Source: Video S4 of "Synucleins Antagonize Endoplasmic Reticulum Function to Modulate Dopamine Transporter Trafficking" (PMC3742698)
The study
The authors use human neuroblastoma SH-SY5Y cells to test whether three related brain proteins, alpha-, beta- and gamma-synuclein, affect how the dopamine transporter (DAT) is distributed and moved within the cell.

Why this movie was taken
It is part of the basic description of where DAT lies in live transfected cells; no synuclein transfection is mentioned for it. Cells express DAT-mCherry (red, the tagged transporter) and VSVG-GFP (green, a viral glycoprotein used as a model cargo of the secretory pathway). Left: green channel above, red channel below; right: merge of the two. Single confocal optical section; the methods give 37°C for live imaging unless otherwise indicated. The printed clock, read as min:s, runs from 00:00 to 06:42 over 60 frames, about 7 s apart on average. Scale bar 10 µm. According to the caption, an added white arrow is shown from 00:47 to 03:18 to point out one object.

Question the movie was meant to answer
Where are DAT and VSVG in these cells, how does each signal move over time, and to what extent, if any, do they coincide?

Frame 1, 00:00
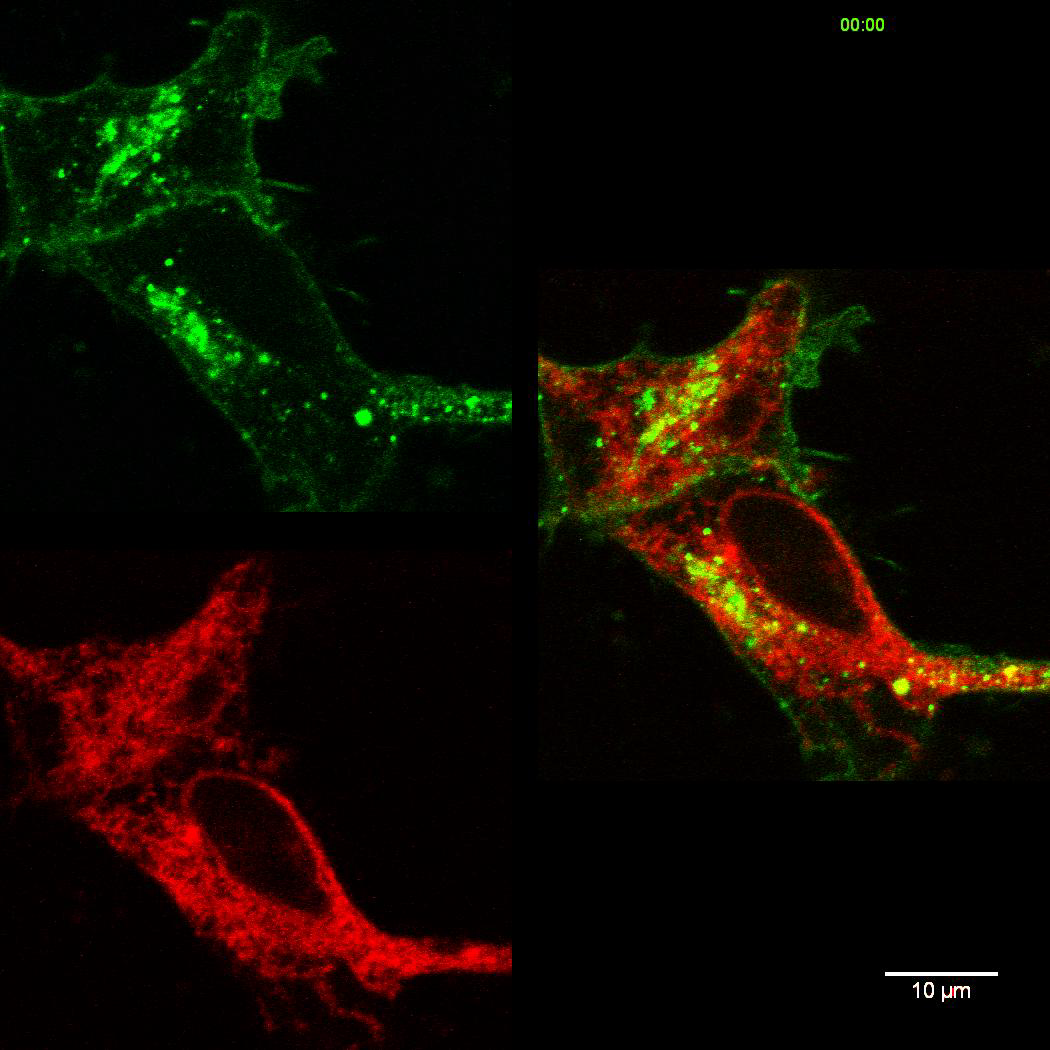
These neuroblastoma cells are running two membrane proteins through one secretory system. Both DAT, which recaptures dopamine at the cell surface, and VSVG, a viral glycoprotein, are normally inserted into the endoplasmic reticulum (ER), pass through the Golgi and travel in carriers to the plasma membrane; surface protein can later be internalised into endosomes. The movie asks how far the two share this route, and whether their compartments move alike.

At the start, they are concentrated at different stages. DAT-mCherry fills a fine cytoplasmic mesh and rims the nucleus of the lower cell, a surface continuous with the ER, so most of the visible transporter is probably in the ER. It extends into the neurite and thin strands at the cell's lower edge, but barely outlines the surface. VSVG-GFP has largely advanced further: it marks juxtanuclear clusters, probably Golgi, scattered puncta, and the plasma membrane, including filopodia and a thin surface protrusion on the upper cell. Puncta crowd the neurite, with one large body at its base; they could be secretory carriers or endosomes.

The signals overlap in two ways. At the probable Golgi clusters DAT is no brighter than the mesh around them, so that overlap is probably VSVG membrane lying amid dense ER, unresolved by light microscopy. At the large body, however, DAT is about 1.5 times brighter than just around it, and a bright DAT patch also matches a large VSVG body within the neurite. These bodies may hold both proteins, or lie against thicker ER. Movement cannot yet be judged.

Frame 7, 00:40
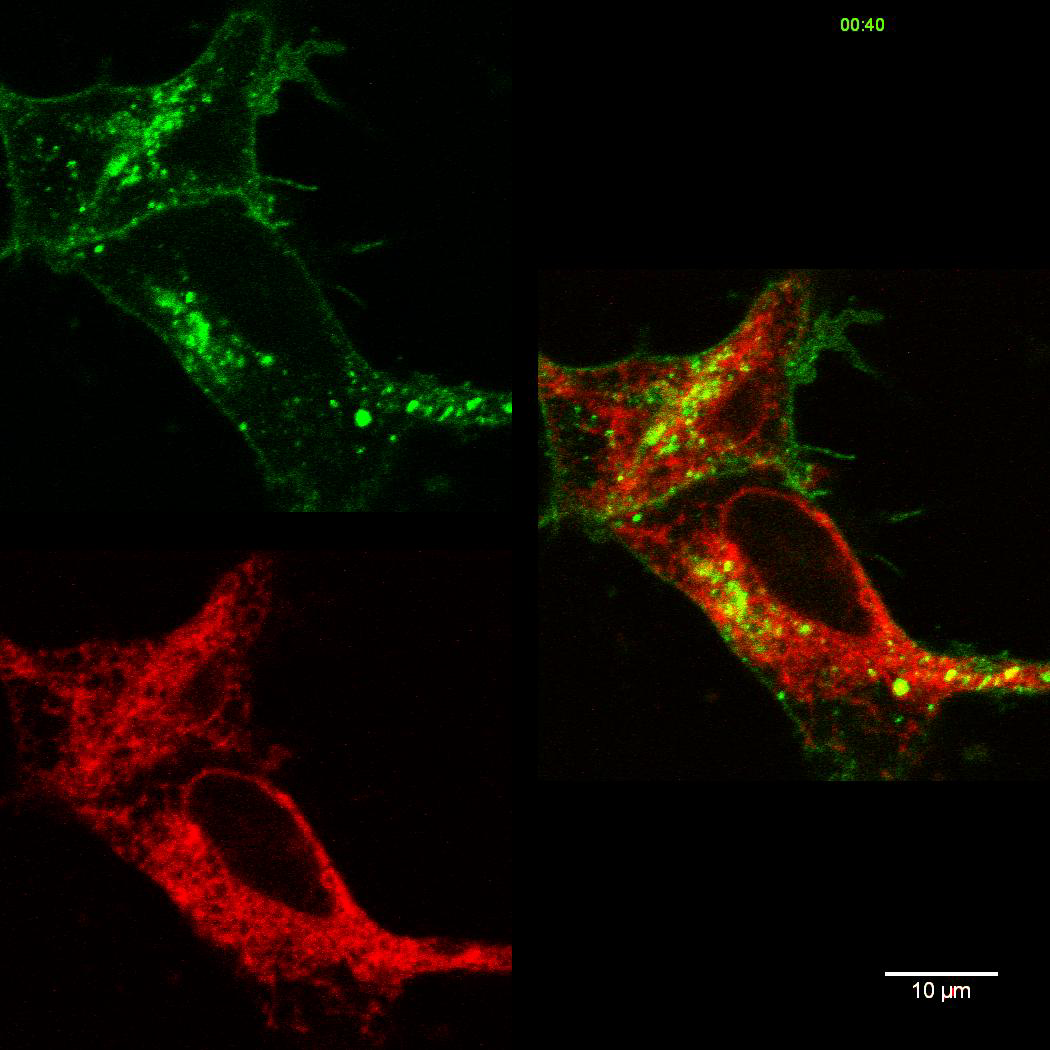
VSVG and most DAT now differ in how they move as well as in where they lie. VSVG-bearing vesicles are rearranging within seconds: puncta in the neurite change position and spacing between successive time points, some now looking elongated, and more lie scattered at the far side of the upper cell. This is probably motor-driven transport along microtubules, though at about 7 s sampling, with vesicles also leaving the optical section, individual paths and net direction are uncertain. The juxtanuclear clusters shift only in detail, as expected of Golgi.

The large body at the neurite base makes one short excursion, about 2.5 µm toward the soma between 00:06 and 00:20, returns by 00:27 and then holds still. DAT at its resting place falls by more than half while the body is away and recovers when it returns, so a pool of DAT probably travels with it. That fits a tethered carrier or endosome holding both proteins better than chance overlap with the ER.

Elsewhere DAT keeps its mesh and nuclear rim, while its thin strands at the lower cell's edge redraw themselves, consistent with ER tubules remodelling. No DAT spots visibly accompany the small moving puncta, although dense ER could hide a faint cargo pool.

The upper cell's VSVG-marked protrusion has also changed from a broad flap to finger-like branches, probably through actin remodelling.

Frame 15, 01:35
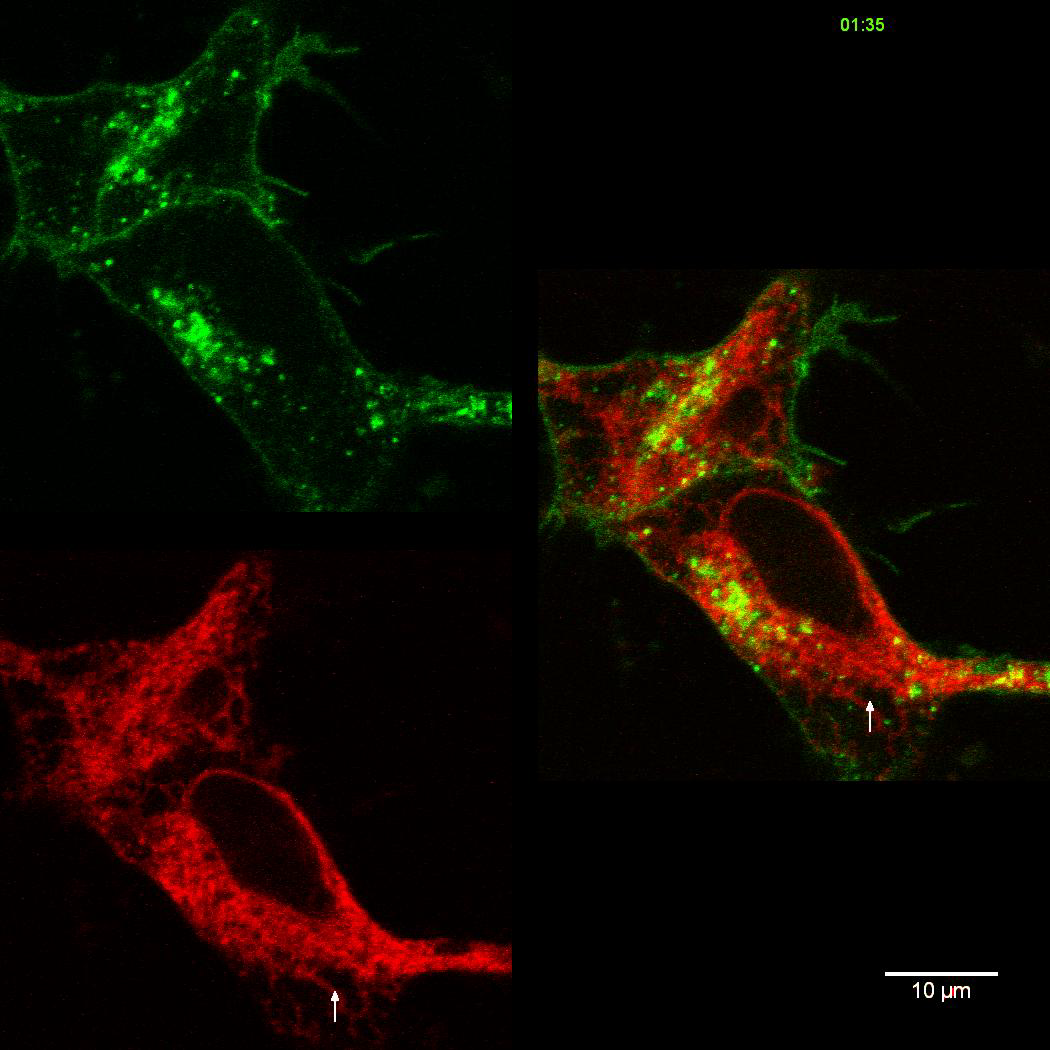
The lower cell is carrying some DAT in its large VSVG-bearing body while holding most of it in a remodelling ER-like network. Around 01:08 a round DAT body lies about 1.6 µm to the soma side of the VSVG body, and by 01:15 the VSVG body is close to that spot with DAT beside it. The two channels are probably read a few seconds apart, so one moving object appears split; when it slows, at 01:21 and 01:28, the two signals coincide again. This favours a single carrier or endosome holding both proteins over ER merely lying nearby. The body wobbles but persists until 01:28, then appears as smaller, dimmer spots; fission, movement or leaving the optical section could explain this.

The arrow, absent from the VSVG panel, picks out a fine DAT strand at the margin of the dense mesh, with no VSVG structure matching its shape. Its thinness and link to the mesh suggest an ER tubule, while DAT also opens into clearer loops near the cell contact and beside the upper nucleus. Neurite puncta keep redistributing while the juxtanuclear clusters persist.

At the surface, the upper cell's VSVG-marked filopodia lengthen by about 01:15, then one fades, through retraction or loss of focus.

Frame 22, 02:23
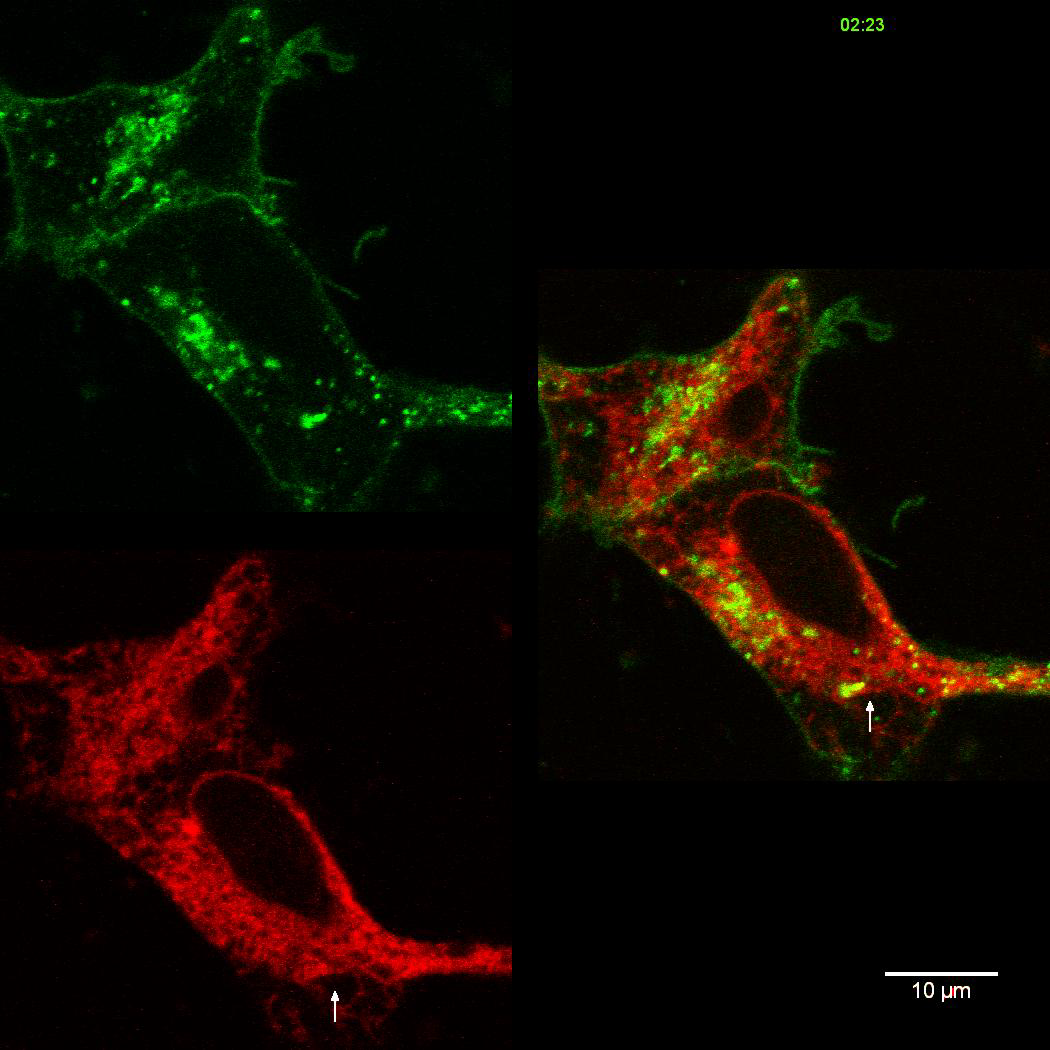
The lower cell is now probably hauling its large body from the neurite base into the soma, with VSVG and DAT moving together. The body is compact again at 01:42, so its earlier dimming was more likely a brief exit from the section than fission. It then shifts about 4.5 µm inward by 02:23, mostly after 01:49, dimming at 02:09 and looking elongated and two-lobed from 02:16. If it is one object throughout, dynein-driven transport is plausible.

DAT behaves as cargo of this body. Its signal at the new site rises more than threefold by 02:09, as VSVG arrives at 02:16, and falls at the old site as the body leaves it. Neighbouring mesh stays in place, so the rise is unlikely to be ER remodelling alone. The compartment could be a secretory carrier, an endosome or a lysosome, since DAT is recycled and degraded through endosomes and lysosomes in other cells (PMC6386010); nothing here marks which. The arrowed strand has largely faded by 02:16, through ER remodelling or defocus.

Small VSVG puncta now line the narrow cytoplasm between the nucleus and the cell surface. The upper cell's long filopodium reappears by 01:42 and is lost by 02:02, while a VSVG-marked process beside the lower nucleus bends into an arc, consistent with actin remodelling or movement out of focus.

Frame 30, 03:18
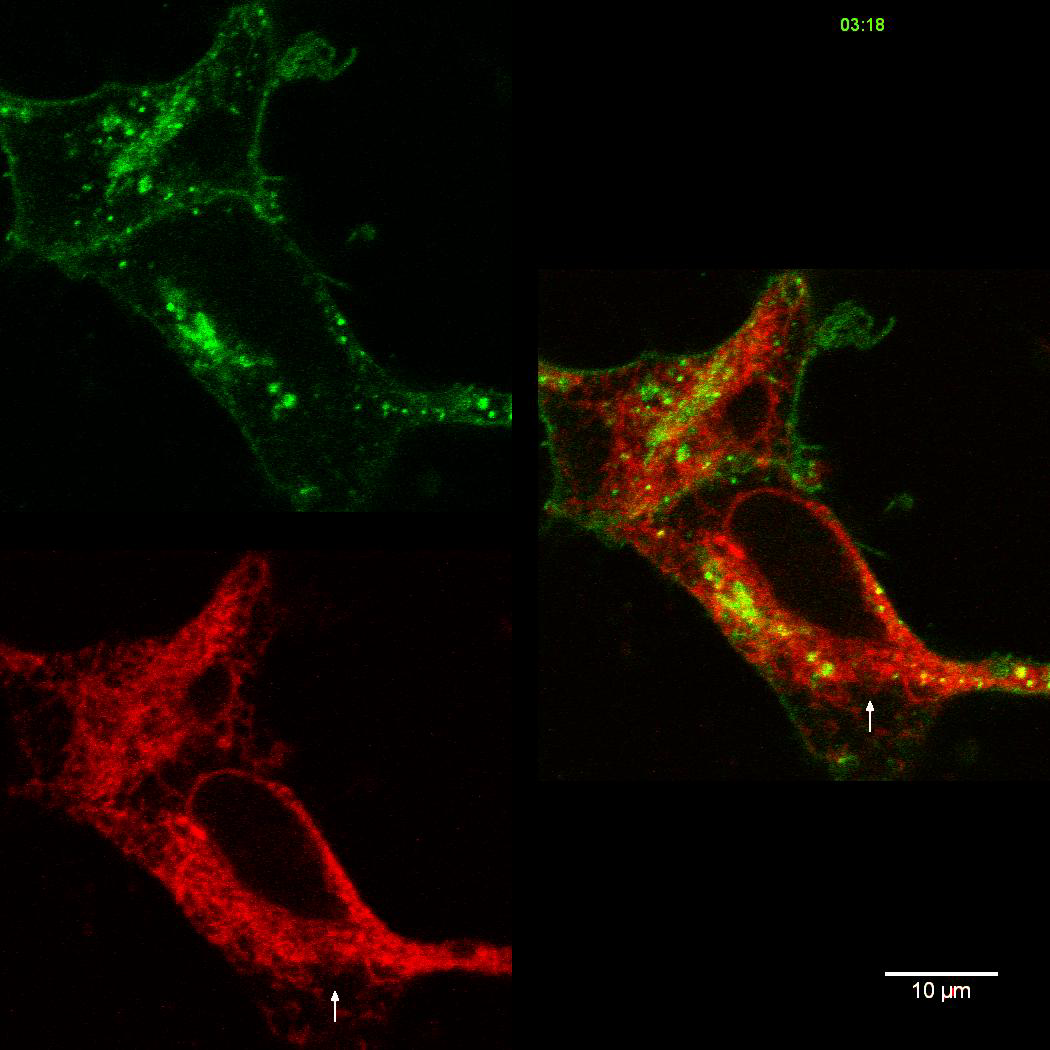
The lower cell is moving its large DAT- and VSVG-bearing body inward in steps. It holds the body at the soma edge until about 02:57, usually two-lobed, and a bright DAT patch sits on it throughout, 1.2 to 1.9 times brighter than the mesh around it. By 03:04 both signals have dropped there by more than half, and by 03:11 a dimmer VSVG cluster lies about 3 µm nearer the probable Golgi; at 03:18 this is two or three close spots. Joint arrival, pause and departure is strong evidence that the two proteins share one structure. Pause-and-run motion suits an endosome or carrier pulled by motors, and it may be several joined vesicles rather than one; fission is also possible.

At the new site DAT brightens by roughly half as the cluster arrives, but the mesh is so dense that no separate DAT spot can be resolved. No DAT strand is now visible at the arrow.

VSVG puncta line up across the neurite base at 02:50, suggesting a microtubule track. The neurite later holds fewer small puncta and one large body. The DAT mesh and nuclear rim persist.

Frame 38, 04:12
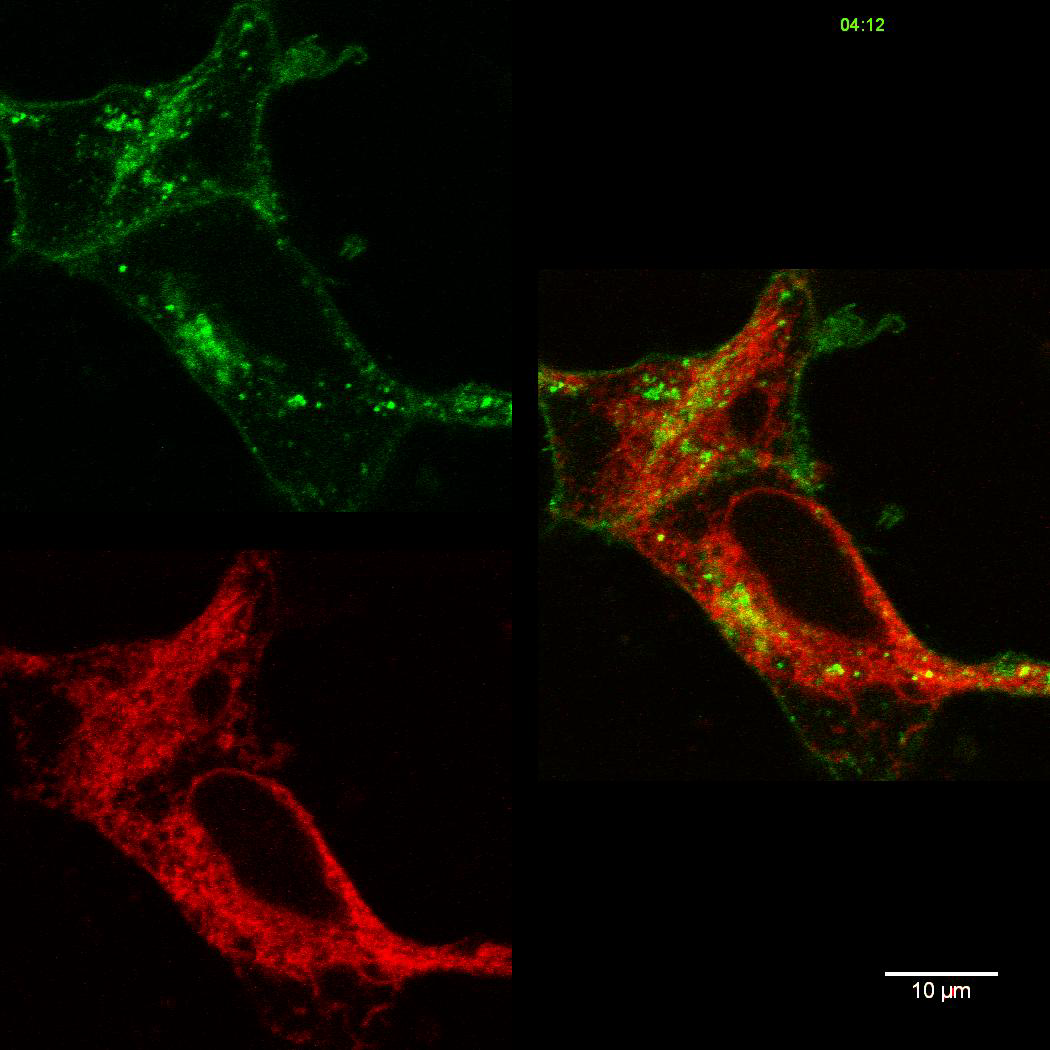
The lower cell has stopped making clear inward progress with its large VSVG-bearing body. Between 03:18 and 04:12 the body jitters by only about 1 µm and ends slightly closer to the neurite, while a second bright VSVG structure shows up about 2 µm away on its Golgi side at 03:38 and 03:51. Opposing kinesin and dynein pulls, or tethering, could explain the stall. Bright VSVG puncta reappear at the neurite base, while one beside the nucleus creeps just over 1 µm toward the neurite before fading, so traffic is probably bidirectional.

DAT stays bright around the stalled body but forms no separate spot in the dense mesh, so its companion pool can no longer be followed. A DAT loop frames a clear gap at the neurite base from about 03:24, and strands become clearer in the thin cytoplasm below the mesh by 04:12, consistent with ER tubules extending or coming back into the section. Several VSVG puncta sit in mesh gaps without DAT, whereas others, including a nearly stationary one near the cell contact, overlap DAT without a matching DAT spot. For these small puncta ER proximity remains likelier than shared cargo, though not proven.

A VSVG-marked process beside the lower nucleus coils into a compact clump by 03:51, and a thin filopodium below it is largely lost by about 04:05, through retraction or defocus.

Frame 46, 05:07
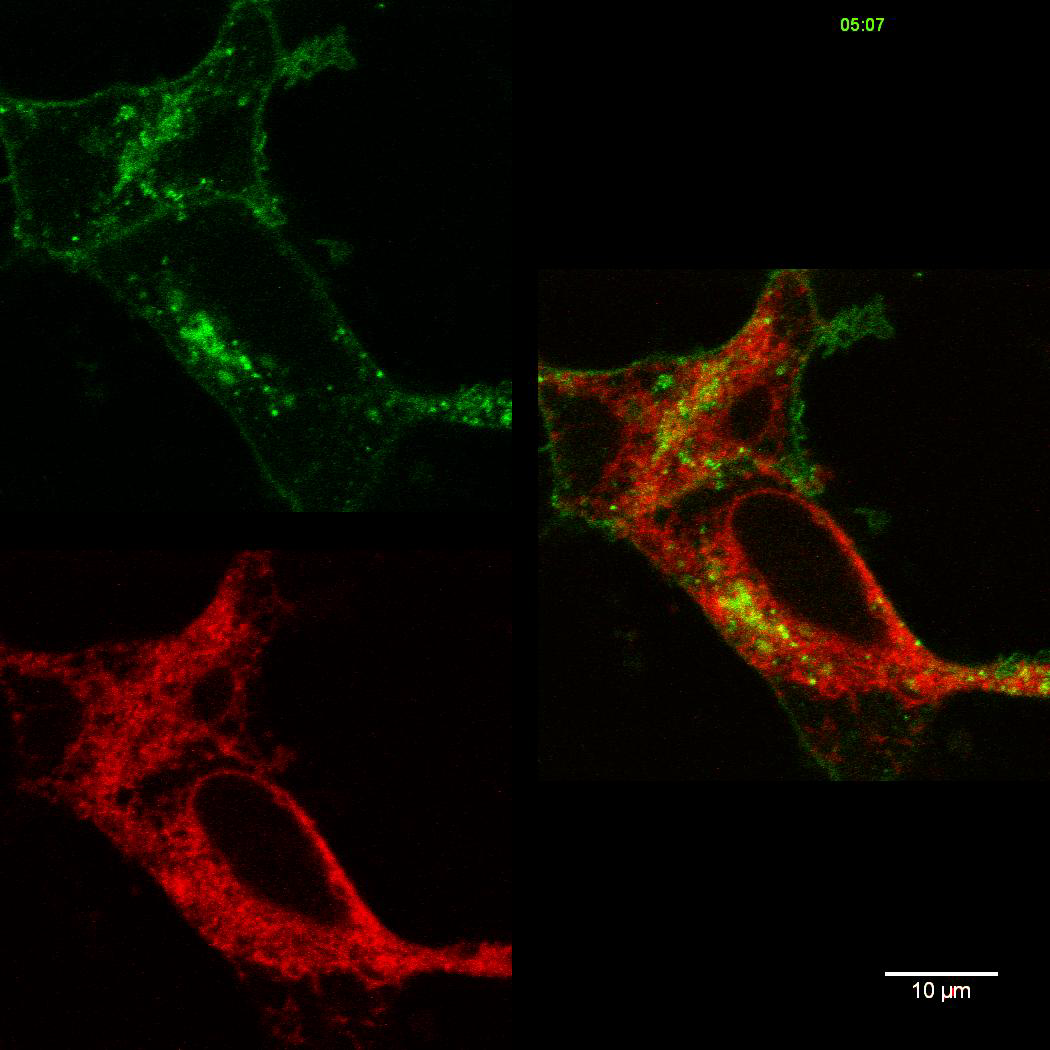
The lower cell keeps shuffling its VSVG-bearing vesicles around a stable DAT network, and its large body appears to come apart or lose a passing partner. At 04:12 to 04:19 a small bright spot emerges from the body's neurite side and by 04:33 lies about 2.5 µm from it. The rest stays behind as a dimmer, diffuse body near the same place and keeps fading to 05:07. A separating vesicle is plausible, but two overlapping structures moving apart, or a body sinking from the section, would look the same. By 05:07 smaller puncta string out between the probable Golgi and the faded body; these could be pieces, carriers leaving the Golgi or endosomes arriving. Vesicles have thinned at the neurite base, while the neurite holds many small puncta, consistent with continuing transport.

The punctum near the cell contact drops out after 04:25. A spot is seen about 1.8 µm away at 04:53, then at the old place at 05:00, and none by 05:07, as a loosely held vesicle bobbing through the section might do.

DAT keeps its mesh and nuclear rim, with no clear spots matching the small VSVG puncta. Its fine strands below the mesh look more broken, through ER remodelling or defocus. The upper cell's hooked protrusion becomes a compact, looped ruffle, probably through actin remodelling.

